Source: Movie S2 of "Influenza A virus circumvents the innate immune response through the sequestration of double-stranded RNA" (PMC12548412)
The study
The authors ask whether influenza A virus makes double-stranded RNA (dsRNA) during infection and how the viral protein NS1, known to bind dsRNA, relates to it. They use immunofluorescence of infected cells and high-speed atomic force microscopy (HS-AFM) of purified viral ribonucleoprotein complexes (vRNPs), which their earlier work showed can make looped dsRNA in vitro.

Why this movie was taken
It is a cell-free experiment. vRNPs purified from virions (PR8 strain) synthesised RNA in vitro, then purified recombinant His-tagged NS1 was added for 1 h on ice. The sample was placed on bare mica and imaged in buffer at room temperature in tapping mode. A looped structure seen after NS1 addition was followed over an extended time while the applied force was increased by gradually lowering the setpoint. There is no fluorescent label; brighter means higher above the surface. Single panel, scan area 300 × 300 nm, observation period 450 s (226 frames, so about 2 s per frame); no printed clock or scale bar.

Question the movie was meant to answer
How does the looped structure formed in the presence of NS1 behave during prolonged scanning with increased force?

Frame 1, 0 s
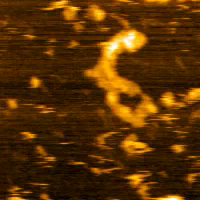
A single RNA–protein assembly lies on the mica, made in a cell-free reaction where influenza vRNPs synthesised RNA before NS1 was added. In a vRNP, nucleoprotein coats the genomic RNA, which folds back into a double-helical rod, with the viral polymerase at the paired RNA ends. The authors' earlier work showed that some vRNPs deform during synthesis and carry a loop of dsRNA, probably nascent RNA paired with template released from nucleoprotein, with both loop ends close together on the deformed vRNP (PMC8271009). NS1 is a dimer whose RNA-binding domain grips the dsRNA backbone largely irrespective of sequence, and it can self-associate.

The tall, rounded upper end is therefore probably the vRNP body, and the curved strand leading to a lower closed loop is probably the dsRNA loop with its limbs drawn together. The whole is about 140–150 nm long, with a side projection and a bare gap roughly 30 nm across. The rim of the loop looks about 15 nm wide, the bend nearly 40 nm and the upper shaft about 25 nm, all far broader than naked dsRNA (2–3 nm, or about 8 nm under the tip). The loop thus probably carries a protein coat, most likely NS1, although height alone cannot exclude nucleoprotein. The small particles around it may be free NS1, and their streaks suggest loose attachment. Rising tip force will now test how firmly the coat and its underlying strand hold together.

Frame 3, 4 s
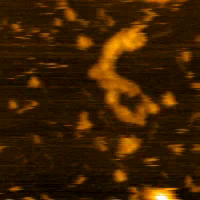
The assembly holds its architecture through these first scans: the curved strand, tall upper end and closed lower loop all persist, with the bare gap still open. Its contacts with itself and with the mica therefore outlast several seconds of tapping at this force. The side projection changes shape and angle slightly from scan to scan, so it may be a more flexible part of the complex. The apparent loss of height is probably a display effect, because a much taller object at the field edge now sets the height scale; it should not be read as loss of coat protein.

The surrounding particles are far less firmly held. Below the loop, material goes from ring-like to elongated to compact, and other particles shift or disappear between scans. This supports weak adsorption, with diffusion and tip drag both possible causes. Streaky material beside the upper end could be a mobile RNA tail or loosely bound protein, but its identity is unresolved.

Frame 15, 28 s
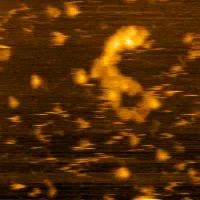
The looped assembly keeps its overall fold through another 24 s of tapping: the curved strand, tall upper end and closed loop persist in every scan, with no lasting break. If the force has already begun to rise, it has not yet exceeded what holds the strand together and to the mica. The loop's lower rim looks thicker now, but one scan cannot show added protein. The strand's apparent height recovers as the much taller edge object leaves the field, which supports the earlier reading that no coat had been lost.

The surrounding material, probably free NS1 and small NS1 clusters, keeps exchanging positions. Below the loop, one cluster separates into two particles, appears joined again, then smears out and re-forms as an elongated body before shrinking. Particles also approach the loop's outer knob and the side projection without visibly staying attached. Weak self-association could explain this, but so could tip drag; neither contact demonstrates NS1 binding to RNA.

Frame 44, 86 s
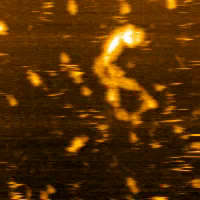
The looped complex is loosening into a leaner, more open form without breaking. Its bare gap grows from a squat opening into a roughly triangular one about 35 nm across, while the limb from the outer knob to the lower rim narrows from about 38 s onward and is now the thinnest part, nearly 10 nm wide. At the loop's neck, what looked like a broad mass now resolves into strands that seem to meet or cross. The rising force may be stripping or pushing aside weakly held protein, or the strand may be relaxing across the mica; a sharper tip could also narrow it. The rim thickening at 28 s did not persist. The upper end remains tallest and does not slim, as expected if it is the vRNP body, where nucleoprotein still packs the RNA, rather than part of the coated loop.

Particles beside the bend still come and go without lasting attachment. However, one below the loop and a faint, low thread nearby keep their places, so not all surrounding material is mobile. The thread could be bare RNA.

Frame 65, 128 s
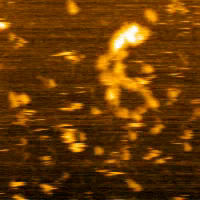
The looped complex opens a second, smaller gap at its bend, showing that this thick region contains two strands running side by side. The hole first opens clearly at 90 s, closes again within a few seconds, reappears at 104 s and stays open, about 10 nm wide, from 112 s onward. Such flickering suggests that the contact between the strands yields and re-forms before it gives way. The strands meet above and below the hole, giving a figure-eight-like outline. They are probably the two limbs of the coated RNA loop held together by protein, with rising force displacing the loosely held part. The inner-bend knob now reads as part of one strand rather than a free side projection.

The large loop stays closed and becomes rounder. Its rim is beaded, with a thin, low link near the lower corner at 114–120 s that looks fuller again by 128 s, so this is not a break. A short spur on the lower rim, with particles trailing from it at times from about 88 s, is gone by 114 s, probably loosely held protein lost from the coat. A spot on the loop's near limb stays tall, suggesting uneven coating. Nearby particles, including one lingering inside the bend, show no lasting attachment.

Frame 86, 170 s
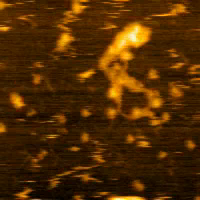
The loop is losing its coat in patches, exposing a thin filament that still holds it closed. At the lower corner, where a low link flickered earlier, the beaded rim is gone by 142 s. A smooth thread about 5–8 nm wide takes its place and is still there at 170 s, joining the tapering near limb to the lower rim. In the paper's companion movie, an RNase III-sensitive loop of RNA on a vRNP appears about 8 nm wide, so the thread fits naked dsRNA broadened by the tip, though width alone cannot prove it. The bulky beads are therefore probably protein, most likely NS1, displaced by the tip, while the RNA backbone bears the load.

The bend rearranges too. A cluster docks where the tall upper end meets the outer strand at 154–158 s; by 160 s it is gone, and by 164 s the upper end runs straight into that strand as a continuous rod, perhaps because protein was left or pushed there. The inner strand is reduced from 164 s to a knob on a thin link, so its coat is failing as well. The upper end's dimming is partly a height-scale effect from a tall object entering the field. Other clusters touch the bend at 134–136 s and the neck at 164–166 s, but neither stays attached.

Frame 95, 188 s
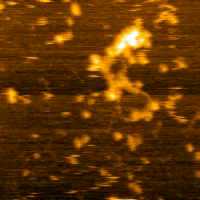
The exposed filament now spreads along the loop to the far limb, so the coat is coming off in patches at several sites. The far limb, between neck and outer knob, was broad and beaded at 170 s. From about 180 s its outer part is a thin thread, still joined to the knob at 188 s. The same thread-under-beads pattern at the lower corner, on the bend's inner strand and now here strengthens the view that an RNA backbone, probably duplex, carries removable protein. At the lower corner the first thread is clear through 186 s and can still be followed faintly at 188 s, when a baseline shift within the scan lowers contrast there, so the loop remains closed.

The bend's gap also widens to roughly 15–20 nm, and its inner strand stays a thin link, while the tall upper end resists stripping, as a vRNP body with its own packed nucleoprotein might. A cluster now touches the outer bend, too recently to call binding. The separate low thread nearby stays in place while particles come and go around it, consistent with adsorbed bare RNA.

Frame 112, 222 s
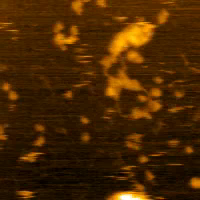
The loop is now held largely by exposed filament, while its remaining coat is confined to discrete islands. The lower-corner thread, faint at 188 s, is clear again from 190 s and runs as a smooth arc from the near limb to the lower rim at 210–222 s, although single scans lose it. The far-limb thread also persists. At 214 s it runs unbroken from neck to lower rim with the outer knob standing just beside it, so the knob is an attached particle rather than part of the strand; at 222 s crowding particles partly hide it.

Stripping reaches the bend's outer strand too: it thins beside its gap by 210 s, and at 222 s only slender links bridge the gap, leaving the inner knob nearly isolated. Patchy coat loss with preserved continuity further supports a backbone, probably duplex RNA, that outlasts its protein contacts under tapping. The upper end stays bulky; its dimming at 222 s reflects a taller object at the field edge.

The cluster touching the outer bend at 188 s is gone by 200 s, and the streaky chain beside it at 194–200 s disperses, so neither shows stable binding.

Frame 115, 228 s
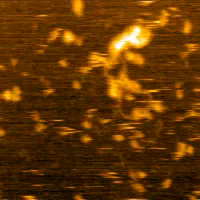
The loop stays closed on its exposed filaments, so this interval shows continuity rather than further stripping. The particles crowding the outer knob at 222 s are gone by 224 s, uncovering an unbroken far-limb thread at 224–226 s; they had hidden the filament without visibly recoating it. The near-limb thread is also continuous into the lower rim. At 228 s streaks cross the far limb, but a short thread still rises from the knob, so this is not evidence of a break. The inner knob and its slender links at the bend persist as well.

A small particle, probably free NS1 or a small cluster, seems to cross the bare gap from the far limb to beside the neck within 6 s, if it is the same one throughout. That suggests weak hold on the mica, with diffusion or tip drag moving it. The streaky cluster now at the outer bend is too recent to call binding. The upper end's brightening reflects the tall edge object leaving the field, not added protein.

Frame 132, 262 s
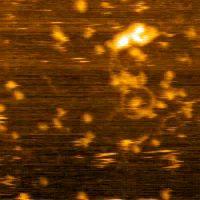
The loop loses another coat island, by stages, and relaxes into a nearly round filament ring about 45 nm across. At 230 s the outer knob already stands clear of the far limb, which forms a smooth, unbroken arc; the knob touches again from 232 s, and the limb is drawn out to a point toward it at 232 and 238 s. By 250 s it has separated once more and a thin, continuous thread runs where it had sat. The knob was therefore probably removable protein, NS1 or nucleoprotein, making reversible contact rather than forming a junction in the RNA, and it probably pulled the strand outward while attached. The smooth curve at 256–262 s suits duplex RNA, which is stiff over tens of nanometres and far less prone to crumpling than single-stranded RNA.

The bend follows the same course: its two strands are slender by 240 s and outline a second rounded opening at 250 s. The inner strand is hard to trace by 262 s, so its continuity is uncertain. Bulky material persists at the upper end, neck and lower rim.

The streaky cluster at the outer bend has dispersed, so it did not bind stably. The particle now inside the ring, probably free NS1, has no clear attachment.

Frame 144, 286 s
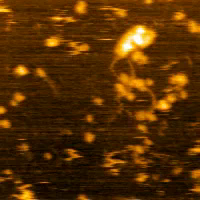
The complex now shows filament in both of its loops, with most remaining coat confined to the upper end, neck and lower rim. At the bend, the inner strand that was doubtful at 262 s is traceable again from 266 s, and by 270 s two thin strands enclose a rounded opening. They still run from the upper end to the neck at 286 s, about 30 nm apart, so the strand was obscured, not cut. The neck's coat now resolves into separate globules, probably NS1 or nucleoprotein clusters.

The particle inside the large ring moves against the neck by 266 s and stays there for 20 s, longer than earlier contacts; it may be held by neck protein or RNA, or by the mica. The ring still looks closed at 282 s, but its lower corner is faint and interrupted at 286 s. One scan cannot distinguish a break from lost contrast.

A cluster touches the far limb from 278 s, and a particle sits at the end of the separate low thread at 282–286 s. Both suit NS1–RNA contact, but neither yet shows stable binding.

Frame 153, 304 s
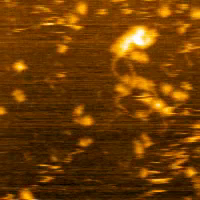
The large ring is still a closed loop of exposed filament, so the doubtful lower corner at 286 s was lost contrast, not a break. By 296 s a smooth thread again runs from the near limb into the lower rim, and it can still be followed at 304 s. Both strands of the bend loop also persist, though the inner one is faint.

The cluster on the far limb has now stayed for about 26 s, longer than most earlier contacts. It elongates into two lobes by 300 s, when a chain of particles trails outward from it, but most of the chain is gone by 304 s. This is the best candidate so far for NS1 rebinding exposed RNA, with weak self-association recruiting more protein, though trapping on the mica is possible. It now hides much of the far limb. The particle held against the neck is no longer distinct.

The separate low thread fades after 292 s and is barely traceable by 304 s. It may have detached, been cut, or lost contrast.

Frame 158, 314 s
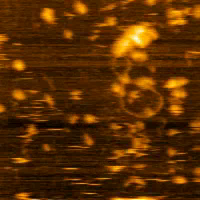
The loop springs into its cleanest form yet, a smooth ring about 60 nm wide, as protein leaves the far limb and the neck loosens. The cluster suggested at 304 s as NS1 rebinding RNA stays on the limb through 306 s, stands just outside by 308 s, touches again at 312 s and is clear at 314 s. The filament beneath it is unbroken, so any rebinding was reversible or was undone by the tip.

From 308 s the neck's protein separates into globules on different strands. The bend loop narrows and the near limb shifts inward and straightens, so neck protein had probably pinned the strands, letting stiff, probably duplex RNA round out once released. Tip pushing could contribute. A lower-rim globule remains, with the thread passing alongside it, and the upper end stays bulky.

Low threads on both sides of the ring are traceable at 314 s, so the fading at 304 s was probably lost contrast rather than detachment.

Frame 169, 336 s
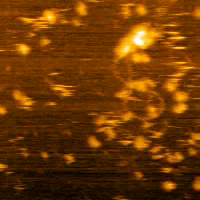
The neck protein regroups while the exposed loops persist, so the loosening at 314 s was reversible. The separated globules and the particle inside the ring gather into an irregular row across the neck by 322 s, and much of it remains at 336 s. Weak protein–protein contacts, probably among NS1 or residual nucleoprotein, could re-form this way, though tip pushing could herd them together. The ring stays about 60 nm wide despite this regrouping, so release of neck protein cannot alone explain its rounding; the RNA may have slid or settled differently on the mica.

The lower-rim globule lengthens along the far limb at 328–332 s, then looks compact and two-lobed at 336 s. It may be spreading along RNA or gaining a neighbour. The bend's two strands still converge on the neck. The lower rim is continuous at 332 s, so its faint, particle-covered corner at 336 s does not show a break.

Below the ring, clusters repeatedly join and disperse within seconds, consistent with weak self-association or tip drag.

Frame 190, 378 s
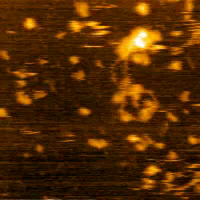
Protein islands are building up again on the large ring, so stripping is not one-way even under continued tapping. At 350 s a thin filament still closes the ring, with globules only at the neck, lower rim and lower corner. The lower-corner globule, on a stretch that was bare thread earlier, stays from 336 to 378 s, outlasting the far-limb cluster that left by 314 s. It is now the stronger candidate for NS1 rebinding exposed, probably duplex RNA, although residual nucleoprotein sliding along the strand or trapping on mica remain possible.

The far limb gains protein less steadily: a particle and an outside cluster meet it at 356 s, a knob sits outside at 372 s, and by 378 s material spans the limb and projects inward, as neck protein also does. The limb has moved inward by several nanometres, perhaps drawn by protein contacts or pushed by the tip.

The bend's strands and tall upper end persist, and the low arc outside the ring stays in place, consistent with adsorbed RNA.

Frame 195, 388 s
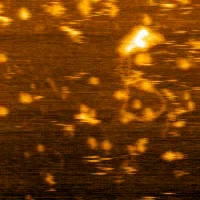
The large ring sheds the protein that had spread along its far limb, so the gain at 378 s was short-lived. By 380 s the inward-projecting material has separated from the limb into particles inside the ring, and by 382–384 s the limb is a thin, continuous arc. One inner particle, probably NS1 or a small cluster, meets the lower-rim globule at 384 s but stands alone again by 386 s.

At 388 s the exposed limb bows outward by several nanometres, making the ring just over 60 nm wide. This fits a stiff, probably duplex RNA filament relaxing once protein contacts release, though tip pushing could also move it. The neck becomes streaky and irregular in the same scan, suggesting looser protein there.

The lower-corner globule has now stayed for about 52 s, so it still fits NS1 rebinding better than the passing contacts do, without excluding residual nucleoprotein. A cluster beside that corner at 386 s is gone at 388 s. The bend's two strands enclose a clear opening at 386 s; their faintness at 388 s does not show a break.

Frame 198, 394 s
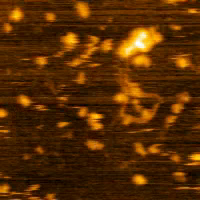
The looped complex shifts in a single scan while staying closed, so its exposed filament moves under the tip without visibly breaking. The far limb is a smooth arc at 390 s. A streaky cluster touches its lower end at 392 s and is gone by 394 s, when the limb has a sharp corner and its lower half lies about 10 nm further in. Stiff duplex RNA should not kink this tightly by itself. Each scan is built line by line over about 2 s, so a strand that moves partway through would also show a false corner. Bare looped RNA on a vRNP in the companion movie also changes outline from scan to scan, so a protein pull is not required. Tip drag or loose adsorption could suffice. The inner particle, probably NS1, forms a chain from the neck to the lower-rim globule at 394 s and could draw strands together, but one scan cannot show that it did.

The bend's two strands are clear at 390–392 s, confirming they were intact at 388 s. At 394 s they appear as one thicker strand, either caught while moving, collapsed together or poorly resolved. The lower-corner globule has now stayed about 58 s. Outside, particles line up toward the low arc, too recently to call binding.

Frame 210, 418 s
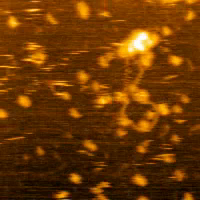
The looped RNA resettles on the mica after the sudden change at 394 s. By 396 s the far limb is smooth again, so the corner lasted one scan; by 410–414 s the ring is round, open and closed by a thin thread. The inner chain is gone too, but with only one scan showing chain and corner together, a protein bridge cannot be separated from a strand moving during the scan.

The bend does not return to its old place. Through 392 s its outer strand bulged away from the inner knob and its inner strand ran straight down from the upper end. From 398 s onward two strands again run to the neck, but they lie about 18 nm nearer the knob: the outward arc is gone, the outer strand is straight, faint and dotted, and the inner strand is a firm thread from the inner knob to the neck. Probably both limbs slid sideways together, though which strand became which cannot be proved. The dotted limb is probably bare RNA moving between scan lines, and its continuity is uncertain.

Protein returns by 418 s: a knob touches the far limb outside and another particle lies inside, too recently to call binding. The lower-corner globule is much reduced at 414 s and bulky again at 418 s, weakening its case as stable NS1 rebinding. Particles touch the separate low thread at 414 and 418 s without displacing it.

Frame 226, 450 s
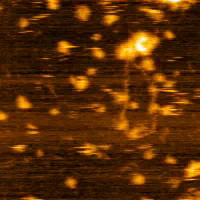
The looped complex opens at its neck, turning the figure-eight into one long loop about 115 nm by 45 nm that hangs from the bulky upper end, probably the vRNP body. At 424–428 s the two bend strands still converge there. By 434 s the outer strand runs straight into the near limb, while the inner strand zigzags into the far limb. They meet or lie close again at 438–440 s, then separate by 444 s and stand wide apart at 450 s.

The neck was therefore probably a reversible contact bridged by NS1 or residual nucleoprotein, rather than an RNA junction. Its globules now sit on separate limbs, consistent with the bridge failing under tip force, though random sliding of loosely adsorbed RNA could help. The result resembles the simple dsRNA loop on a deformed vRNP described before (PMC8271009). The traced strand is about 240–250 nm long; at roughly 0.28 nm per base pair that is some 850–900 base pairs if duplex, close to the shortest influenza segment (890 nucleotides), although other segments could give a partial loop.

Most of the loop is traceable, including the thin lower corner, although the link below the inner knob is faint and its continuity uncertain. The bulky upper end remains, so prolonged tapping has removed or rearranged much of the protein while the backbone, probably dsRNA, largely endures.

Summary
Influenza vRNPs made RNA before NS1 was added. Some vRNPs deform during synthesis and carry a dsRNA loop (PMC8271009), and NS1, a dimeric dsRNA-binding protein, probably coats that loop here. At 0 s the complex is a thick, curved strand with a bulky upper end, probably the vRNP body, and a small closed loop. It holds through 28 s, then slims and opens by 86 s; a second gap flickers at the bend from 90 s and stays open from 112 s. From 142 s coat comes off in patches, exposing a thin filament first at the lower corner, then on the bend's inner strand (164 s), the far limb (180 s) and the bend's outer strand (210–222 s). The outer knob leaves the far limb at 230 s, returns and is off again by 250 s, and by 262 s the large loop is a nearly round thread ring carrying protein islands. Protein then comes and goes: neck globules separate (308–314 s) and regroup (322 s), islands build up (378 s) and leave (382 s). At 394–398 s the bend's strands shift about 18 nm, while the ring shows a corner for one scan only. Finally the neck opens (434–450 s), giving one long loop. The upper end stays bulky throughout. The backbone thus largely outlasts its protein contacts, as expected if many weak contacts cover a continuous RNA.

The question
Largely answered. Under prolonged tapping the looped structure loses or rearranges its thick, beaded coat and reveals a thin, mostly continuous filament, which opens into a larger loop instead of collapsing or fragmenting. The clearest evidence is the thick strand at 0 s, the lower-corner thread at 142–170 s, the thread ring at 250–262 s, the clean ring at 314 s and the long loop at 434–450 s. The exposed filament (about 5–9 nm wide) matches the bare, RNase III-sensitive loop on a vRNP in the companion movie (about 8 nm), whereas the coated rim at 0 s is about 15 nm or more. This fits NS1 detaching from dsRNA, and since such loops are otherwise bare, NS1 is a likelier coat than nucleoprotein. The movie does not prove it: nothing in this field labels NS1, and the enzyme was not used here. The setpoint is not shown and there is no constant-force control, so force cannot be separated from time. Continuity below the inner knob is uncertain at 450 s.

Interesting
1. The neck behaves as a reversible protein bridge. Its globules separate, regroup and finally part with the limbs, so NS1 self-association may hold RNA strands together and compact the loop. Moderately sure that the neck is a contact rather than a junction, unsure that NS1 makes it, because bare loops also change outline between scans. Test with self-association-deficient and RNA-binding-deficient (R38A/K41A) NS1.

2. The upper end resists forces that strip the loop. It is probably the deformed parent vRNP still holding the RNA ends, as in the companion movie and earlier work, though looped-RNA vRNPs are known to break at lower force than intact ones (PMC8271009), so its survival suggests either modest force here or added stability from bound protein. Moderate confidence in the identity, low in the cause. Test by labelling nucleoprotein or polymerase with antibodies, and by measuring breaking force with and without NS1.

3. Protein returns to exposed filament, as on the lower corner from 336 s, though it was reduced at 414 s. NS1 may rebind dynamically, or residual protein may slide or be pushed by the tip. Low confidence. Test by washing out free NS1, tracking dwell times at constant low force, and adding RNase III to the stripped loop to check for duplex.

